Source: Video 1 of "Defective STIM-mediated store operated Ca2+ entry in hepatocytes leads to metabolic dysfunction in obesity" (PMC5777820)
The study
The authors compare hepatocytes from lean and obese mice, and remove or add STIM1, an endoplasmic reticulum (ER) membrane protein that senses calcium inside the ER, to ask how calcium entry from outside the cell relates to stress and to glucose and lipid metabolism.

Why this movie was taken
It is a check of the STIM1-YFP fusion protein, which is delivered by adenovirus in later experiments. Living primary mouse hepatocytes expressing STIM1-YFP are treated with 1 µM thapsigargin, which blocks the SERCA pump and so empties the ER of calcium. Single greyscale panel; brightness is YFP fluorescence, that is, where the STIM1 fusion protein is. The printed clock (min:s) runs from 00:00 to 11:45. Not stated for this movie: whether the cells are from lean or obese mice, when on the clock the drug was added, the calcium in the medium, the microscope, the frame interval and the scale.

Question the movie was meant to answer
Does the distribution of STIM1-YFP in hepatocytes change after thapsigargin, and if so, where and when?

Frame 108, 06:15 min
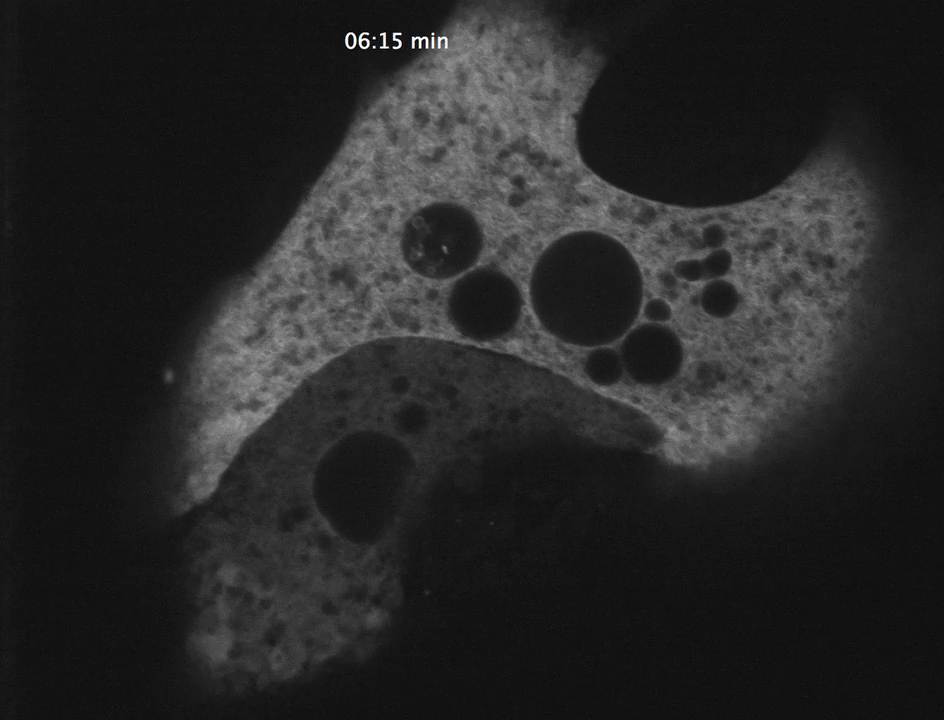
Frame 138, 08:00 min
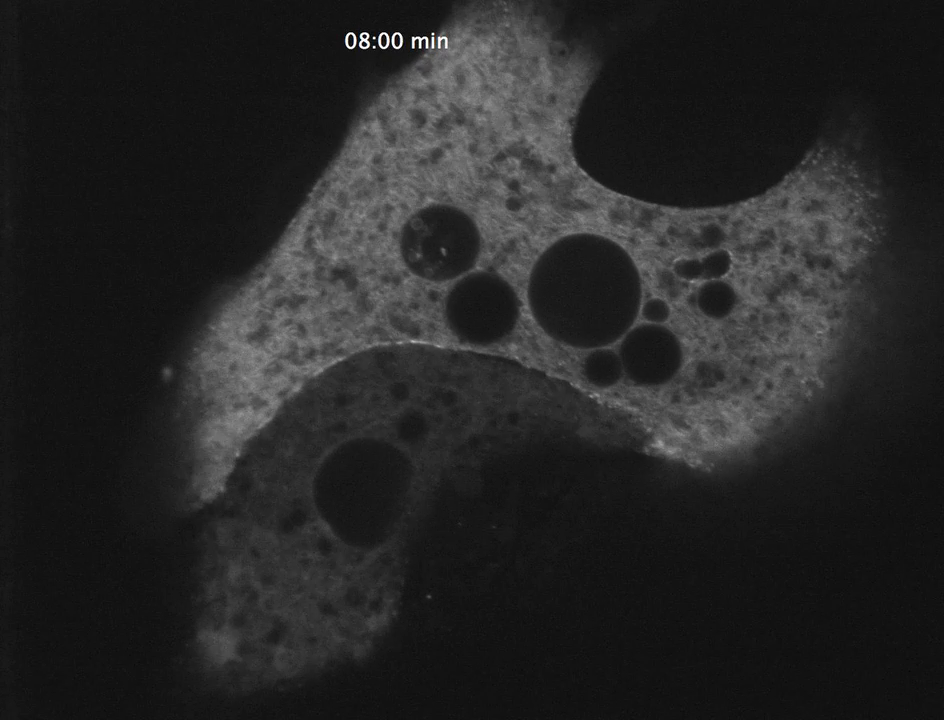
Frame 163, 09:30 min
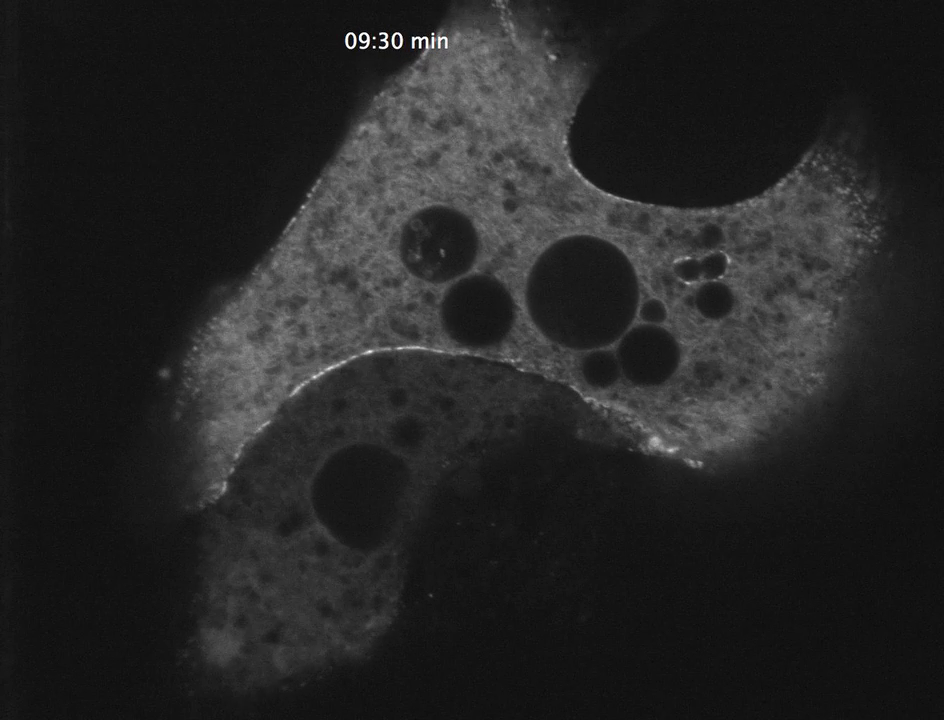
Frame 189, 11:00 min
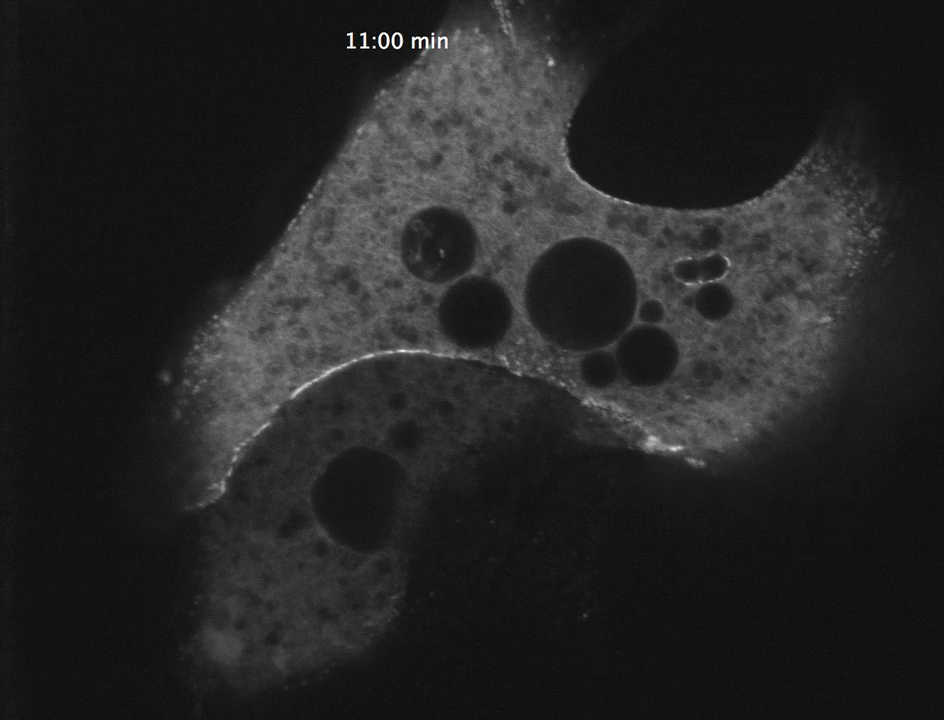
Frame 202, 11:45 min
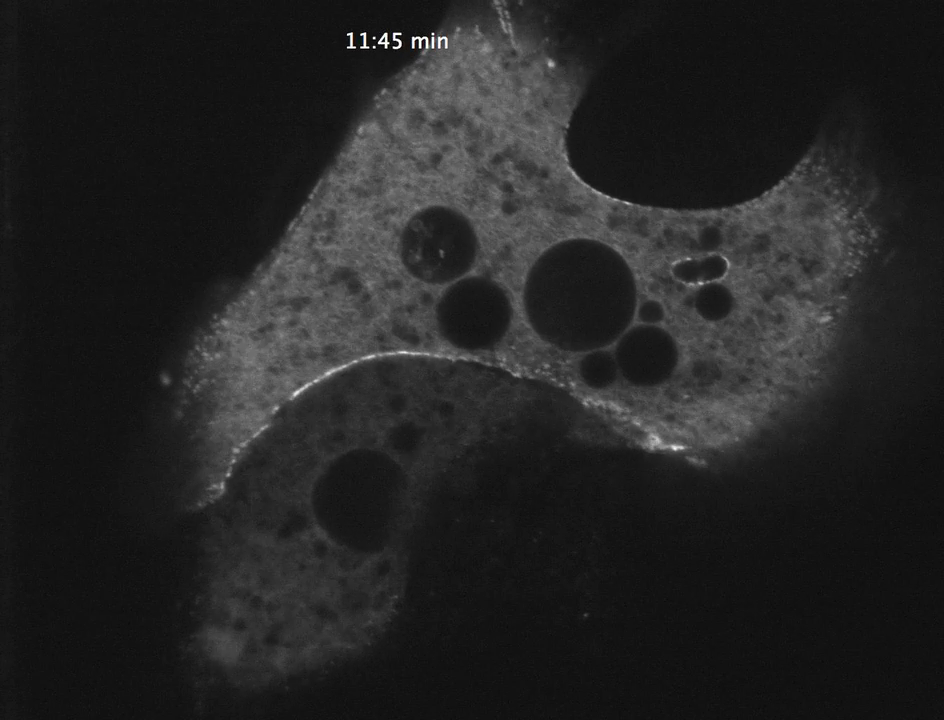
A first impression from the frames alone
STIM1 selectively outlines one internal two-lobed compartment deep in the cytoplasm. Seen: the rim around this pair has no distinct STIM1 beads up to about 07:15. It gains spots by about 07:30-07:45, a beaded outline by 08:15-08:45, and a nearly continuous two-lobed outline by 11:15-11:45. Similar-sized bodies just above and below it, and all the large round bodies, stay unrimmed although they touch the same STIM1-filled ER. Known: activated STIM1 is trapped where ER meets plasma membrane carrying PIP2 and Orai. Inference: this compartment may have a plasma-membrane-like surface, such as an infolding, an internalised piece of cell surface, or a canaliculus-like lumen. If so, store-operated junctions would exist inside a hepatocyte, away from its outline. An endosomal or lysosomal membrane contact specific to activated STIM1 is another possibility. It is one structure in one cell.

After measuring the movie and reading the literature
STIM1 outlines one internal-looking cavity after calcium loss
In one liver cell whose internal calcium store was emptied, the calcium sensor STIM1 gathered at the cell edge and, within about half a minute, also outlined one two-lobed dark body that looks buried in the cell, while eight tracked round bodies gained no similar beaded outline.

What this body is cannot be settled here: no z-stack, lumen dye, membrane marker, control or second cell exists. The finding is 1 of 9 tracked bodies in 1 cell.

STIM1 lies throughout the ER until calcium leaves it, then clusters where ER meets plasma membrane. The movie shows this in a mouse hepatocyte, and one dark two-lobed body inside the outline is rimmed as well. The first reader saw this correctly. Of 205 frames, 48 are distinct, one per 15 s. The body is bare at first and carries beads from 7:45-8:15. Its rim rises from 1.21±0.02 to 1.83±0.10 times local cytoplasm. With one measure applied everywhere, it responds at 8:15 and six stretches of cell edge at 8:00-8:45; two cytoplasm boxes, the largest body and the other cell's nucleus do not respond. None of eight round bodies gains a beaded outline by eye, and six of eight show no rim increase. Two show small rises, 1.14 to 1.26 and 1.13 to 1.21.

Several measurements limit this. Edge sharpness fell at five of the eight round bodies, so focus was not constant and a faint rim there could be missed. The pair drifted in shape before its rim appeared. A weak waist signal rose briefly, so two touching bodies are not excluded. 'Nearly continuous' is by eye; 37-41% of the perimeter passes a 1.5-fold level. Focus change alone fits poorly, since it should not create beads at the time the whole cell edge beads.

My preferred reading, inferred only, is a pocket or cleft of cell surface cut by the optical plane (about 52%). It shares the edge's texture, timing and gain, and a paired beaded line at the top of the cell looks like another cleft. A closed vacuole (25%) and lipid droplets (15%) remain. 'Deep in the cytoplasm' is true only of this plane, and no calcium entry was measured.

The paper uses the video only to show that the fusion works. Its figures measure edge against cytosol. Fig 4C shows bright STIM1 around internal bodies in an untreated fixed cell, so internal outlines need not be store-operated.

Nearest in print among papers opened is STIM1 at the Chlamydia inclusion, present before store depletion; phagosome contacts (review) and surface-connected tubules bearing ER tethers are related. Acinar STIM1 avoids apical membrane, against a canaliculus. What remains new is one thapsigargin-timed example in a hepatocyte; ten searches found no match. A membrane-impermeant dye with a z-stack would decide: filling means a surface pocket, exclusion a closed compartment.

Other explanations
1. Closed internal organelle (endosome, lysosome, autophagic or macropinocytic vacuole) with contacts for active STIM1. For: no connection seen. Against: needs a binding partner; timing equals that of the edge. About 25%.
2. Ordinary lipid droplets (two touching or fused) recruiting STIM1. For: droplets are abundant in hepatocytes of this paper; a faint waist signal persists. Against: 0 of 8 round bodies gains beads, though their identity (droplet, nucleus, vacuole) is unknown. About 15%.
3. Focus drift bringing a rim into view, display scaling or general ER condensation. For: edge slope fell at 5 of 8 round bodies; pair drifts in shape. Against: loss of sharpness would blunt a rim; 3 of 8 incl. the adjacent body are unchanged; beads appear with the cell-edge response, and cytoplasm beads do not rise. About 5%.
4. Overexpression-only ER wrapping. For: stacked ER at the plasma membrane in STIM1-YFP cells. Against: does not explain why only this body. About 3%; it could also exaggerate the best explanation.

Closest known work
Nearest opened: PMC4411163 (passages): STIM1 enriched at the Chlamydia inclusion membrane, already before thapsigargin and without Orai1. Same: STIM1 at an internal vacuole. Differs: infected HeLa cells, constitutive.
PMC9813420 (passages; review): STIM1-ORAI contacts at the phagocytic cup and early phagosome, citing Nunes et al. 2012 (not opened). Same: STIM1 at surface-derived membrane. Differs: phagocytes.
PMC11839039 (passages; preprint): ER-plasma membrane tethers including MAPPER at internal-looking tubules continuous with the surface; PIP2-positive vacuoles open to the surface in BLTP2-lacking cells. Differs: no STIM1 response found in the passages read.
PMC2887489 (passages): STIM1-YFP in acinar cells goes basal and lateral, not apical, after thapsigargin; internal puncta noted, not pursued. Mildly against a canaliculus.
PMC8332569 (abstract only): ORAI1 in muscle transverse tubules, plasma membrane invaginations, pairs with STIM1.
Left as new: one live hepatocyte example of a thapsigargin-timed beaded STIM1 outline on one internal-looking body, identity unknown.

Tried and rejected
First mask tracker lost the large bodies and failed on d9; replaced by circle fits. Fixed-threshold bead area failed its positive control (border onset 10:15, no onset for the pair), so it was discarded for the top-pixel measure, which finds the border. Rejected as evidence: apparent shrinkage (threshold effect) and lumen brightness. My earlier statement that focus was unchanged rested on one neighbour and is withdrawn: 5 of 8 bodies lost edge sharpness. The waist is no longer used as proof of one cavity.

